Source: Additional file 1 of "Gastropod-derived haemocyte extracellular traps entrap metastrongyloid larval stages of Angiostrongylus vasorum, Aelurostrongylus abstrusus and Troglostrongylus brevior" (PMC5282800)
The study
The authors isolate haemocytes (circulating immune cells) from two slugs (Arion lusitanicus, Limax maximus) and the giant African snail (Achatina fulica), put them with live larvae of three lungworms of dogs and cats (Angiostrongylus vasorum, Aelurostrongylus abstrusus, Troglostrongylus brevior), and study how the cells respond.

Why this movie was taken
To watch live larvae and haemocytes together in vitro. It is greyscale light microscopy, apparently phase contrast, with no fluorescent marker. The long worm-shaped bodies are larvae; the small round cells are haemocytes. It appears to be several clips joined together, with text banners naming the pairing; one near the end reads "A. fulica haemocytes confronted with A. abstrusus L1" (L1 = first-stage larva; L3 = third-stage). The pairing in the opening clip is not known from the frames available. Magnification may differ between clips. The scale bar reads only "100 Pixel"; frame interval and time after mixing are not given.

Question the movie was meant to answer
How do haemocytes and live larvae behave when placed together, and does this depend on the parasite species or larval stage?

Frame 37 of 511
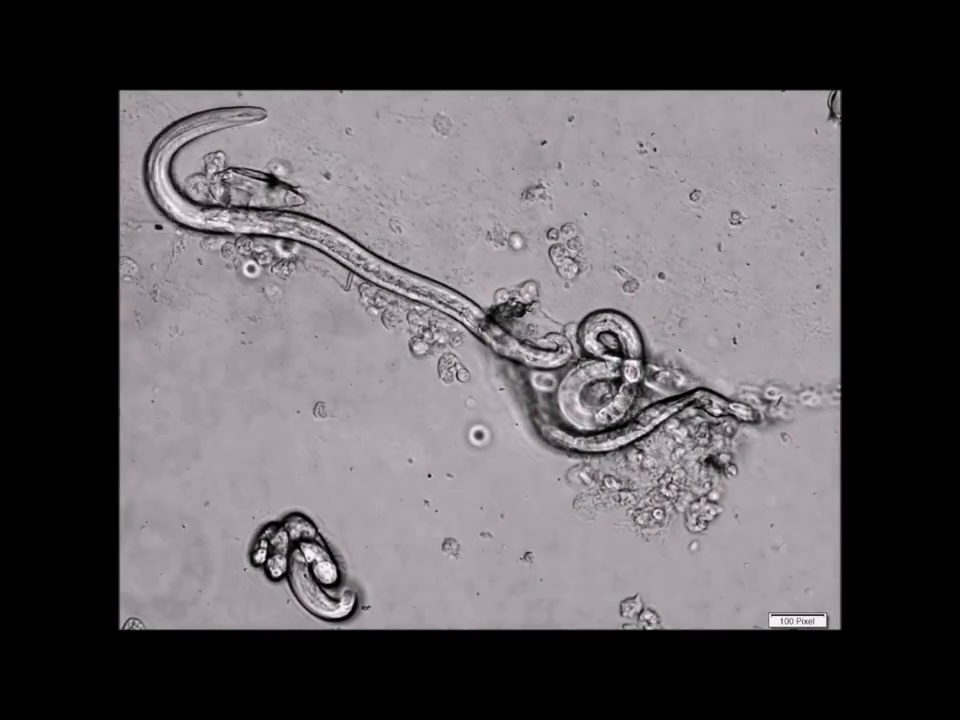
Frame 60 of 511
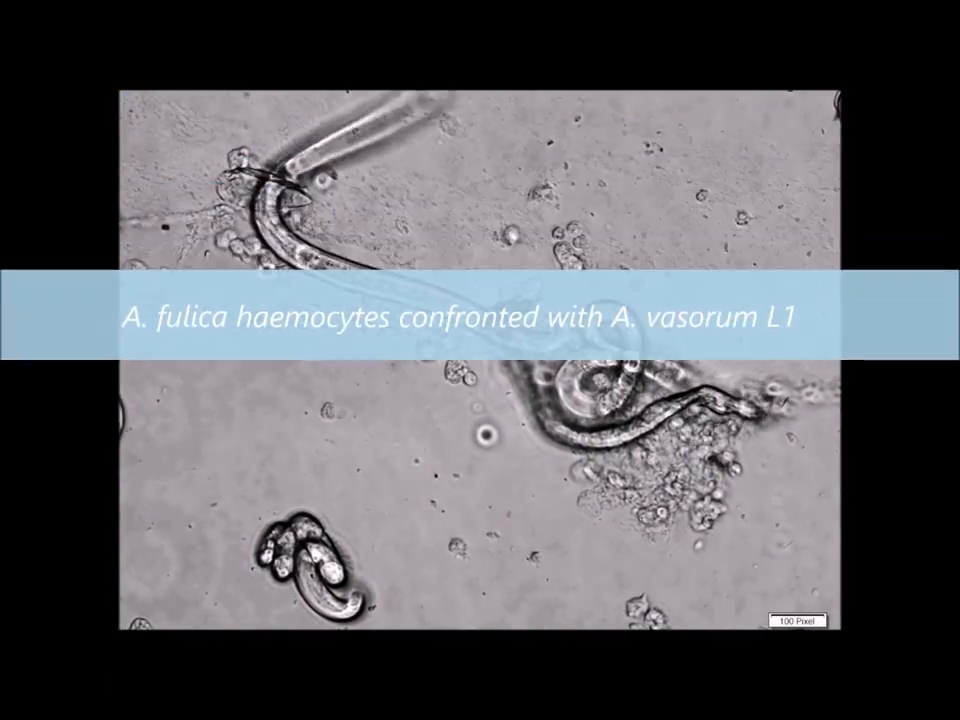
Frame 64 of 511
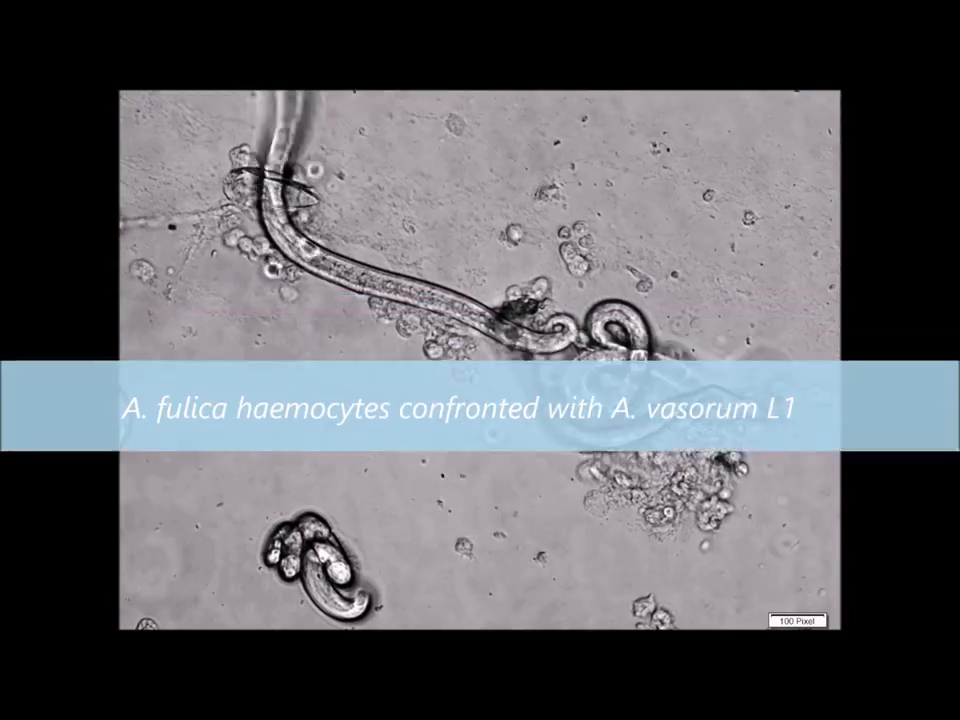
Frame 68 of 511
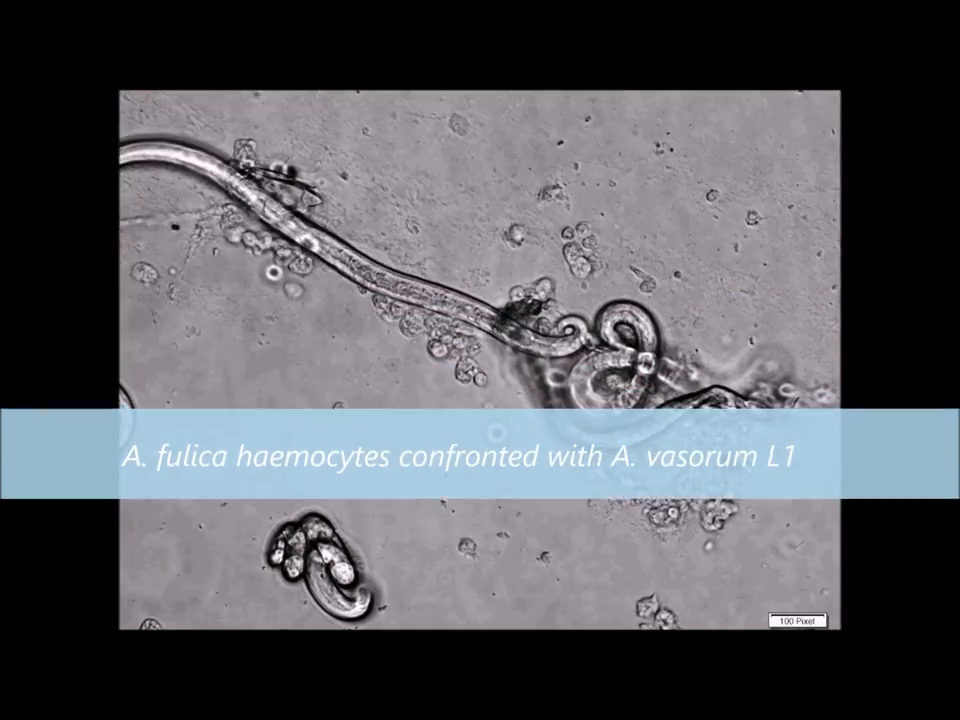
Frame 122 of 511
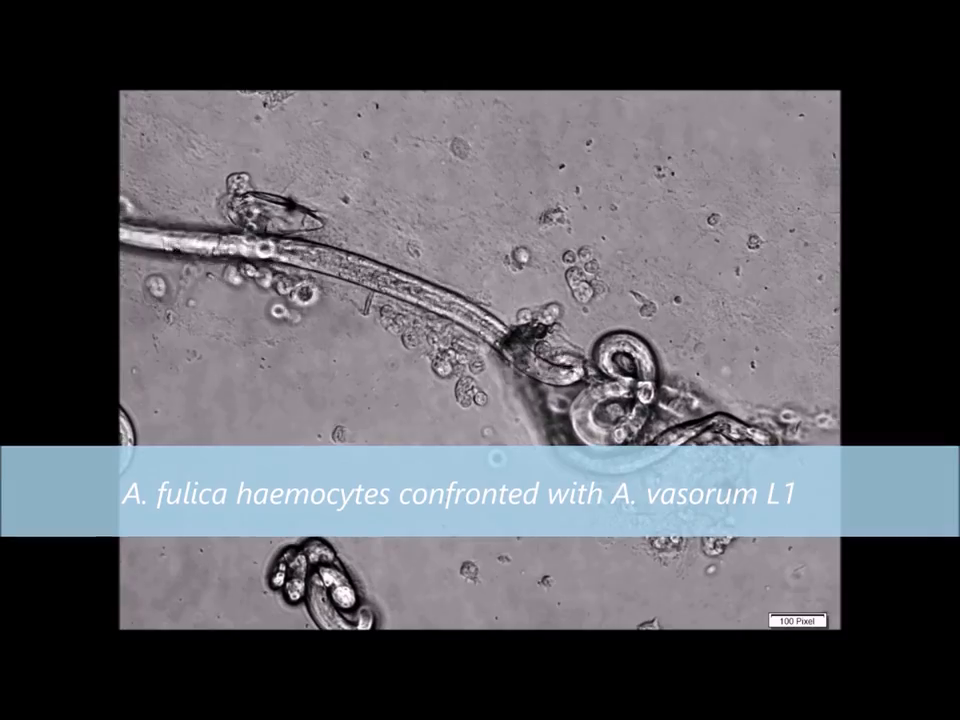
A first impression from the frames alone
Attached or accompanying cells sit on slow body regions, while the fast-moving ends stay bare in all three clips. Seen: the A. vasorum L1 sweeps its free end through haemocytes and it stays clean while cells lie along its middle. The A. vasorum L3 has material only on its inner flank and later near the tail. The A. abstrusus L1 is gripped at mid-body with both ends clean. Inference: local speed and shear may decide where haemocytes can hold, so a thrashing worm could clean itself except near its slow middle. Regional differences in cuticle surface are an alternative. Three larvae, two species and unknown scales make this only a pattern.

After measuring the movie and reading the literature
Bare ends, gripped middle: one worm of three
Only one of three filmed lungworm larvae is gripped at its middle by snail immune cells with both ends clean, so the movie does not show that fast movement keeps a worm's ends free of cells.

The first reader proposed that snail haemocytes hold lungworm larvae on slow body regions, while thrashing keeps fast ends bare, in all three clips. The tests that would establish this, filming capture from first contact and comparing live with immobilised larvae, are missing and cannot be run here. What can be checked is where cells are held, and that matches in 1 of 3 larvae.

In the third clip (A. abstrusus L1), a clump surrounds the middle. The free part swings through 61-101 pixels of arc and stays bare, while the clump moves only -5 to +3 pixels and debris is still. The correlation between clump and swing is modest, so the clump largely restrains the worm rather than riding on it.

In the opening clip (A. vasorum L1), the swept end is bare, but the cells beside the middle are nearly still: the body moved 45-59 pixels, one neighbour at most 6. A gap opens and closes between them. Thin strands seem to cross it, so weak tethering remains possible. The slow part is an end, a hooked tip beside a clump and a second larva. That it is held is inferred from its confinement; the hook was tracked in 39 of 59 frames.

In the second clip (A. vasorum L3), the cluster shifts with the tightening coil, against my first view of it as merely passive background. Later its centre lies 21-28 pixels from the body in frames with a clean outline. The front end then meets dark debris without visibly moving it.

The cause is untested. A larva pinned by an aggregate is slow at that point, so grip and speed cannot be separated. I favour anchorage making the region slow, at about 65% and for these three larvae only. Chance with three chosen clips, cuticle differences and self-cleaning remain open.

The source paper, all five figures of which I opened, already reports anchoring, mainly at one end, of vigorously moving larvae. Fig. 2c shows a gripped middle with free ends; Figs 2d, 4i and 5b show cells at ends, though these stills may not show moving worms. The images of Figs S1 and S2 could not be displayed. In the nearest motility study I opened, live Dirofilaria larvae were entrapped more than dead ones, which says nothing about body position. I found no map of attachment against local speed. That idea is all that is left as new, at about 7%.

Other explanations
1. Speed or shear keeps fast ends clean. FOR: bare fast ends in clips 1 and 3. AGAINST: grip and speed are confounded in both; I noticed no cell being shed, though I did not run a detector for it; the source shows cells at ends (Fig. 2d, 4i, 5b), though those stills may be fixed or still worms and do not decide the matter; live Dirofilaria were entrapped more than heat-killed ones, against simple cleaning of the whole worm but silent on position. About 10% as main cause.
2. Regional cuticle differences. FOR: the paper reports traps near the alae. AGAINST: alae do not by themselves predict clean ends; no label here. About 10%.
3. Chance or choice of clips: one larva per clip, one true case. About 15%.
4. Clip 2 only: loose cells gathered by the tightening coil. FOR: cluster moves with the coil; untested.

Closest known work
Nearest: PMC5282800 (source, opened). Same: gripped, moving larvae with free parts, anchoring mainly at one end. Different: no position-by-speed analysis.
PMC5951940 (passages opened): Dirofilaria immitis with canine neutrophils; clasp-like traps mainly at the anterior; dead stages entrapped less than live. Nearest motility test, but no body map.
PMC4661960 (passages opened): Haemonchus contortus L3; anchor-like traps, clasp-like traps mainly at the anterior; trap induction equal for live and heat-inactivated larvae.
PMC13405181 (passages opened): Lissachatina fulica haemocytes and A. vasorum L1; no positional result in those passages.
PMC12592133 (passages opened): nothing relevant in those passages.
Left as new: only the untested speed-by-position idea; four searches found no direct test.

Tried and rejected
Clip 2 cluster template tracking outside frames 304-324 (scores too low). Clip 2 centreline positions (trace left the worm in most frames). Clip 2 outline distances in frames 300, 306, 318, 324 (mask leaked). Fixed-template tracking of clip 1 cells (good in only 12-19 of 74 frames), replaced by adaptive tracking. Adaptive tracks of the needle before frame 80 and the cells at (275,258), which the worm covers. Clip 3 clump at +/-11 px (search limit), replaced by -5 to +3 px. Slope on body motion as a test of holding: it failed, as the worm's own hook and the clip 1 cell both gave 0.009. Transitions and banner-covered areas were excluded where possible.

